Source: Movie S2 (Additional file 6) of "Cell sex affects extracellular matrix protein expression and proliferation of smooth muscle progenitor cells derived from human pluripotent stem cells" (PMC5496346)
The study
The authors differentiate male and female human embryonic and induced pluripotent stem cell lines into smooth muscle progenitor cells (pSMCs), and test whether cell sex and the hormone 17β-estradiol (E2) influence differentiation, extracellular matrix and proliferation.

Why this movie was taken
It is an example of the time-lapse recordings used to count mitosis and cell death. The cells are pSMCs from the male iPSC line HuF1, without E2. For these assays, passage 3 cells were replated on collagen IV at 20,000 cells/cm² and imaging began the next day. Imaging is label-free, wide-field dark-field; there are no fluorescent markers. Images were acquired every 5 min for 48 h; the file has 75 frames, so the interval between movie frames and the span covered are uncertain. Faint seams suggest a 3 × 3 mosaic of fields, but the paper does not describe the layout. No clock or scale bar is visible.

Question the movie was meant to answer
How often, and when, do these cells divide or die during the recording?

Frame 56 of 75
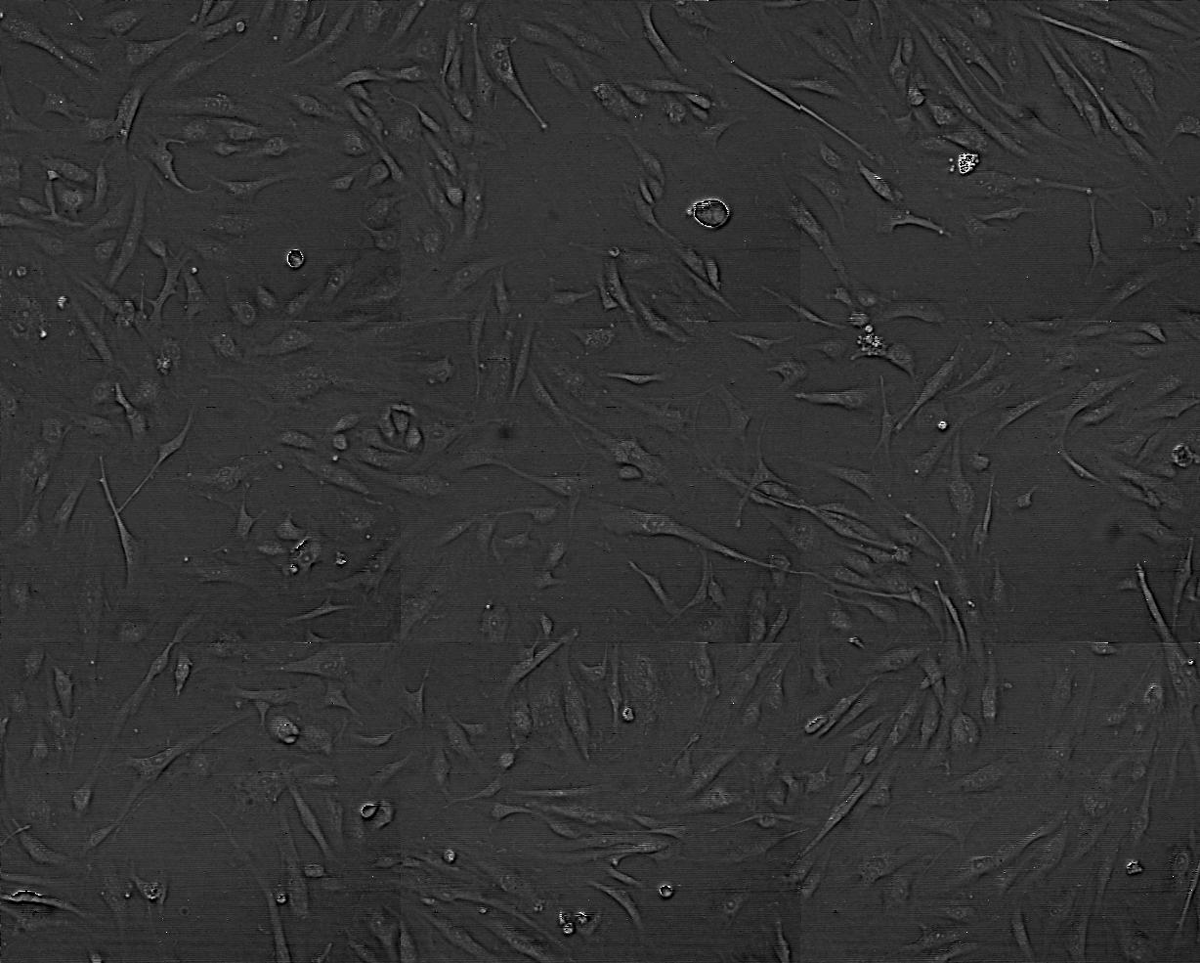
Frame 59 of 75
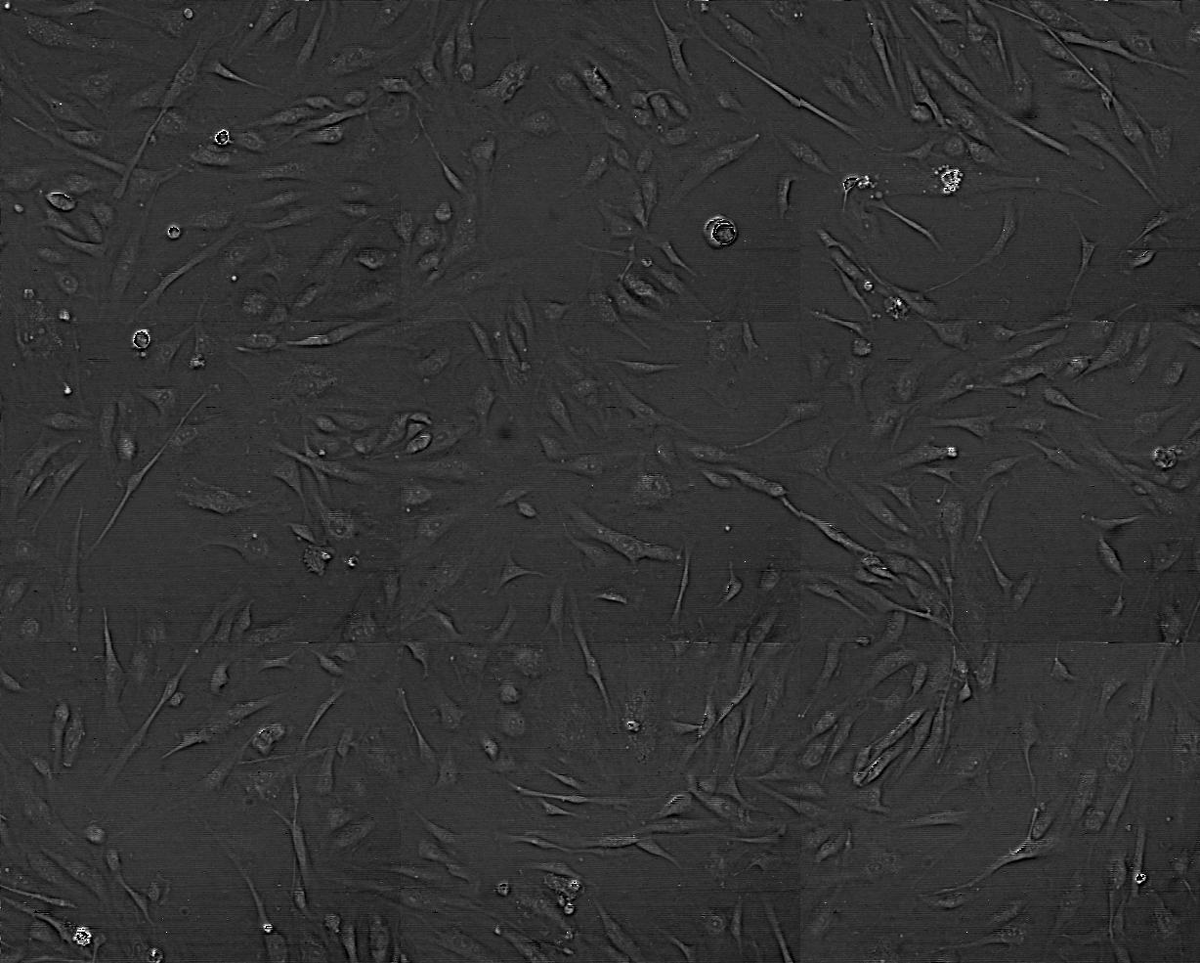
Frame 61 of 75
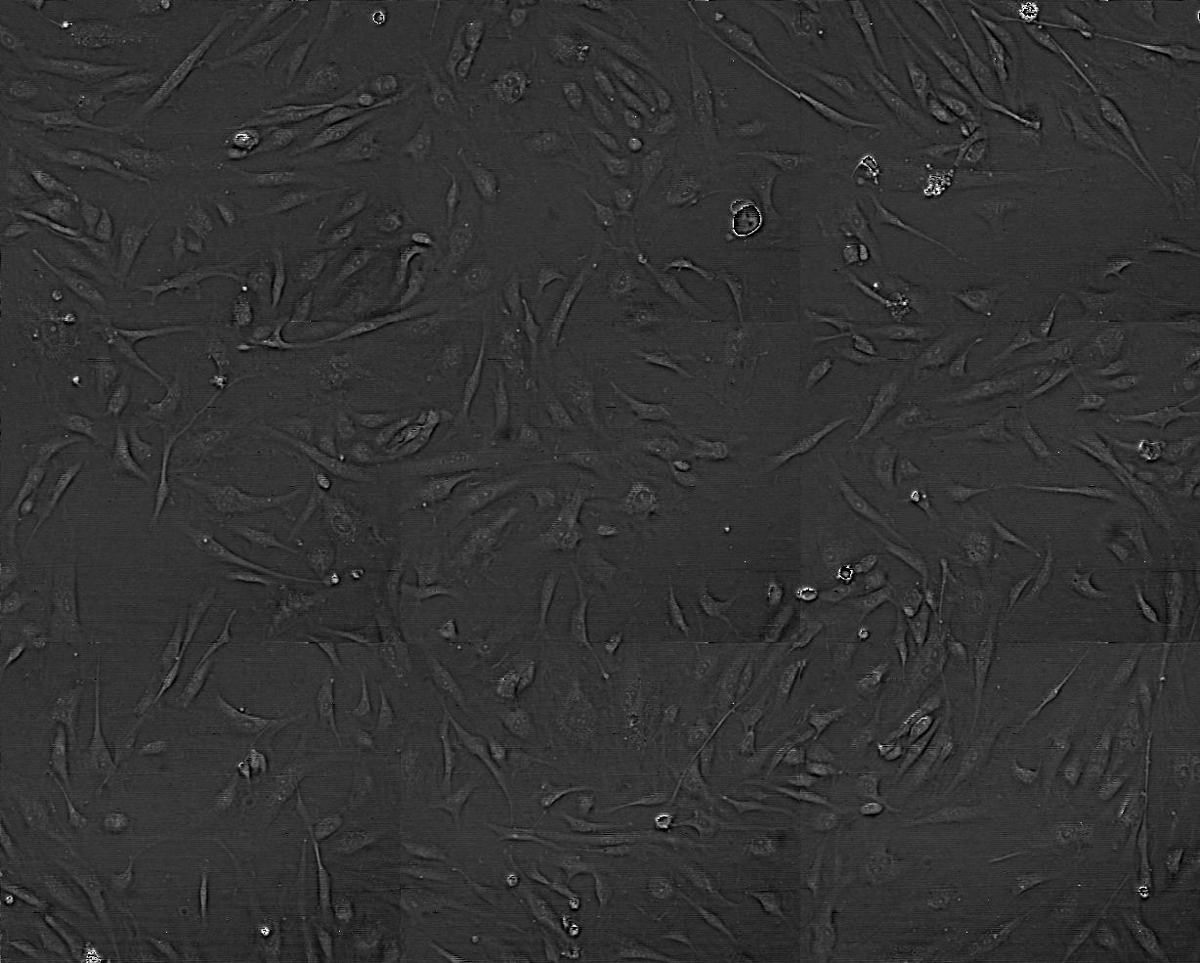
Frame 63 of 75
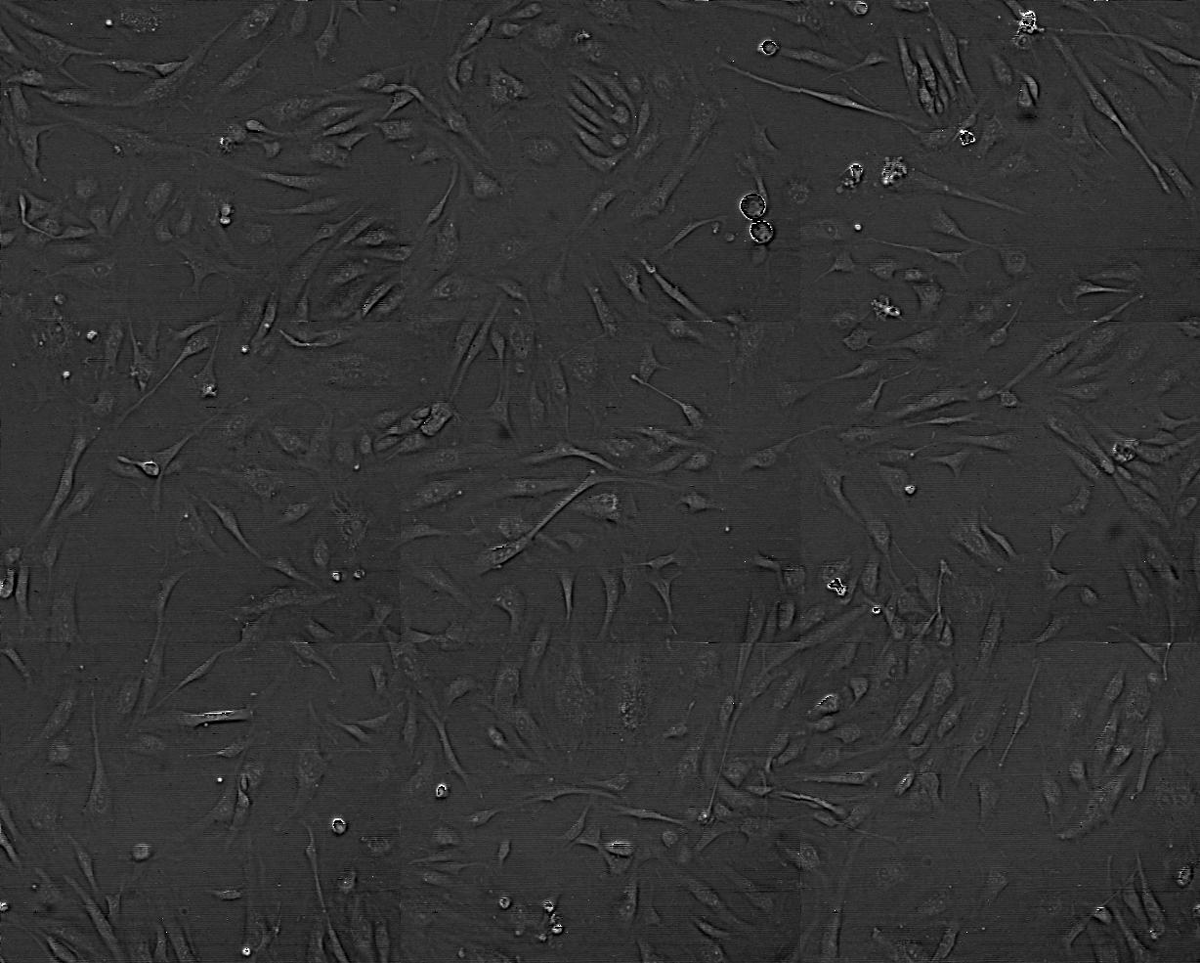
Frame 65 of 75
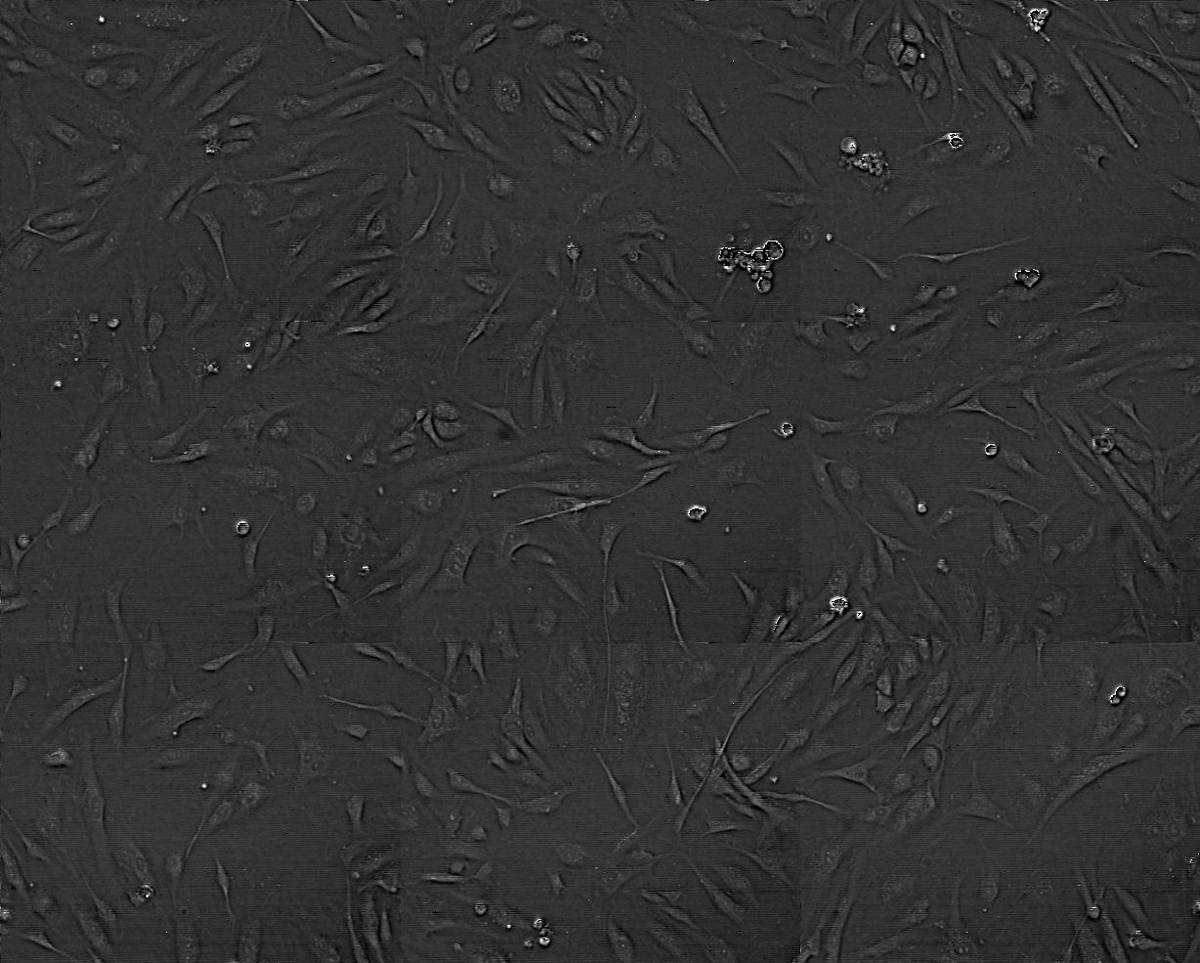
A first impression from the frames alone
A giant round cell becomes a dumbbell, then two equal spheres, then one body again before it fragments. Seen: a smooth sphere gains a second ring and side lobes, stretches into an unequal dumbbell (62), stands as two similar touching spheres (63), is one large ring-edged body with a bulge (64), and breaks into vesicle-like lobes (65). The near-equal two-sphere stage immediately before return to one body is unusual. Established: cytoplasm can oscillate through an unstable furrow when polar cortical tension is unbalanced, and furrows can regress. Inference: shape oscillation or furrow regression preceded death. Secondary lysis of an already dying, blebbing cell is the rival.

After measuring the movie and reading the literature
Giant cell splits, seems to rejoin, then dies
One unusually large muscle-progenitor cell rounds up, stays round longer than any of the other cells checked, pinches into two unequal balls, looks like one full-sized body again a frame later, and then breaks into fragments.

No chromatin or death marker exists for this label-free movie, so whether the cell was in mitosis, and why it died, cannot be tested. What follows concerns one cell.

I scored 65 round-object sequences in the movie, debris included. Typically a flat cell rounds up, shows a bright rim for one to four frames, and is replaced by spread cells. Taking 48 h over 75 frames, a frame is about 38 min, which suits ordinary mitosis better than 5 min does; this is inference.

The cell in question is the largest compact round object in either movie. A broad, granular, flat cell followed by eye through frames 45-55 is replaced by a sphere in 56. It stays round for six frames with small blebs, is a necked dumbbell in 62, two touching spheres in 63, one body in 64, and fragments in 65-66. In 1 of 65 sequences did two spheres return to one body and then fragment.

Fitted volume is about 13,500 px^3 in frames 57-60, 13,100 for the two spheres together and 14,000 in 64, with the same pattern by a second edge. That suggests one cell dividing its own contents. Four results cut against a simple story. The spheres are unequal, about 1.7 to 1. The dumbbell in 62 measures too large in an outer-edge profile, and its lobes are more unequal than in 63, so flow between lobes is neither shown nor excluded. Frame 64 could be two overlapping spheres, since the outline test does not decide; the absence of an inner rim favours one body. And three other large cells were lobed without being seen to fragment.

I favour aborted, unequal cytokinesis followed by death (about 0.58). A cell dying throughout, with giant blebs, is the main rival (0.25); steady volume, clean rims and the flat cell one frame earlier speak against it. Oscillation cannot be judged from one split and return.

Movie S3 gave no such case in 20 sampled sequences; its largest compact round cell left two bodies one frame later. The paper does not report the event: it records completed mitoses and deaths, Fig. 7 plots counts, and Fig. 2 shows stills. Fig. S5 was unavailable. The nearest paper opened, on field-treated HeLa cells, describes blebbing, furrow regression, coalescence and death; hepatocytes regress late without this fate. What remains is one untreated giant progenitor, a new instance of a known failure.

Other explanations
1. The cell was dying from frame 56, and the dumbbell and spheres are giant blebs or secondary lysis (about 0.25). For: blebs and a shed fragment before 62, later fragmentation, apparent size increase in 62. Against: five frames of steady volume and clean rim; both lobes rimmed and granular. Other dying cells checked are knobbly by their first bright frame (#22, #42), a small comparison.
2. Division completed into two unequal daughters that overlap in 64 and both die (about 0.13). For: the outline test does not decide. Against: no inner rim in 64, approaching lobes.
3. A second cell met the first (about 0.03). Against: no second round cell of that size nearby in 61, and the volumes in 63 sum to the parent.
4. Stitching or frame artefact (about 0.01). Against: no shifts or repeats.
Cortical shape oscillation could accompany the best explanation; untested.

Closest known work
Nearest: PMC4444126 (opened at passages). HeLa cells in alternating electric fields bleb at anaphase; some show furrow regression and rapid coalescence into one cell; death is another fate. Same: blebbing, return to one body, death as a fate. Left as new: an untreated, very large stem cell-derived progenitor in which the apparent steps occur in sequence, n = 1.
PMC11090133 (opened at passages): human hepatocytes ingress fully, then regress into binucleated cells with normal timing; differs in prolonged rounding and death here.
PMC8065111 (opened at passages): cites Sedzinski 2011, unequal pressure destabilises the furrow and polar blebs relieve it; same mechanics, untested here.
PMC9957731 (opened at passages): giant cancer cells with asymmetric mitosis and failed separation; cancer organoids.
PMC4891019 and PMC6702736 (listings only): furrow regression in other settings.
No search hit showed this in pluripotent-derived smooth muscle cells, but the searches were limited.

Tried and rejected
Ring thresholding broke up in frames 58-60 and 63; replaced by edge fits. Two-circle versus ellipse test on 64 did not decide. Lobe profiles of 62 were too halo-dependent and went partly against conservation; they made me withdraw my first statement that no volume moved between lobes. My first statement that neighbours round for 1-3 frames is corrected to up to 4. A general claim about giant cells was dropped because the other three were not seen to fragment. Frame 59's inner ring may be an end-on furrow, a bleb or focus and was not used. A check's fit printed nothing and was rerun in a check.

